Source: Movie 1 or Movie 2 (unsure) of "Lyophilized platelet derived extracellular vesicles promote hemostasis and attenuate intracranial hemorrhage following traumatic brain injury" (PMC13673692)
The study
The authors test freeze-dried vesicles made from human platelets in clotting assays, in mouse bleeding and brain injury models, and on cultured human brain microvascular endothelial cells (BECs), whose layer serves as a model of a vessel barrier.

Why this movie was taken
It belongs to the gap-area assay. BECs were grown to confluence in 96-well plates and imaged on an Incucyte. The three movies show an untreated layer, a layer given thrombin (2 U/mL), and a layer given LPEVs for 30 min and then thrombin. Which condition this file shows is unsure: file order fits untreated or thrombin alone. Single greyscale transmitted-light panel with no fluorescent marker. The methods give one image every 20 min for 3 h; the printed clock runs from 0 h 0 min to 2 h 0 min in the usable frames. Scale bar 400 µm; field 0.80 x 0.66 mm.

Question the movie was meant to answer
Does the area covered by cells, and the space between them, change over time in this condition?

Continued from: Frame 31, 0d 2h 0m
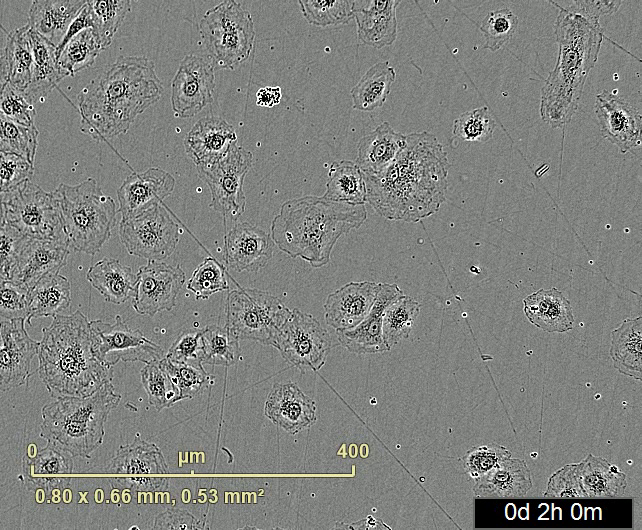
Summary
Brain endothelial cells balance myosin pull against matrix adhesion, cell contacts and actin-driven spreading. At 0 min they were flat but already discontinuous, with an island beside scattered cells. Edges shifted individually until about 8 min. By 12 min many cells contracted together, and by 24–32 min they had shrunk into thick or knobbly bodies trailing fibres, and contacts had snapped. A few margins re-flattened from 36 min, but gains only balanced losses until about 52 min, after which re-spreading prevailed. The most compact cells stayed locked longer, then flattened abruptly one by one between about 1 h 8 min and 2 h; one near the upper edge never did. By 2 h most cells were flat, several contacts had re-formed, and no clear detachment was seen. In umbilical vein endothelium, thrombin activates RhoA and ROCK within 10 min, and Rac1-dependent recovery follows at 30–60 min (PMC4254100). That sequence probably acts here, but no signal was measured. The printed 4-minute steps conflict with the stated 20-minute interval, but they fit a recording of a few hours far better.

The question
Yes, the cell-covered area changes in this condition. It holds at about 53% of the field until 12 min, falls to about 36% at 40–52 min, then climbs slowly to about 46% at 2 h. About a third of the covered area is lost and somewhat over half of that loss is regained, so gaps stay wider than at the start. These are outline measurements that slightly enlarge compact cells, so the loss may be a little underestimated. The companions help identify the condition. The MOESM1 layer starts confluent and stays flat, as the legend says of untreated cells. In MOESM3, which fits LPEVs plus thrombin, some cells also contract, but later and mildly: cover falls from about 80% to 74%, lowest after 1 h. File order, the legend's loss of cell density and the strong contraction therefore all point to thrombin alone here, although the file carries no label. The gentler MOESM3 response agrees with protection by LPEVs, but its field was much denser at the start, and one field per condition cannot separate vesicles from density. Neither area nor shape measures barrier function.

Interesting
1. Fully contracted cells recover late and abruptly, at different times, including one without neighbours. Each cell may need to cross its own tension or adhesion threshold. The timing is well supported; the threshold is a guess. Live RhoA and paxillin reporters, with ROCK inhibition at about 50 min, could test whether lowering tension triggers early, synchronous release.

2. The long cell on the sparse side contracts only in part. Its body draws into a thick cord from about 20 min, but its far end stays flat and it loses only about a tenth to a fifth of its area, while the isolated cell nearer mid-height loses about 70%. It may have stronger adhesion at that end, less PAR1 or a different cell state. The difference is clear, but this is one cell. Calcium imaging at dosing, followed by PAR1 and focal-adhesion staining of the same cells, could separate these.

3. Recovering cells do not simply refill their old outlines, even though fine fibres had marked them. The large binucleate cell re-spreads toward the island as a rounder sheet against two smaller neighbours, and its outer side stays about 40 µm short of where it began. The isolated far cell covers only about two-thirds of its first footprint. Perhaps retained anchors guide the first protrusions, and contact or new adhesions then redirect them. The displacement is well supported; the cause is a guess. Membrane labelling and laser cutting of the fibres could test it.

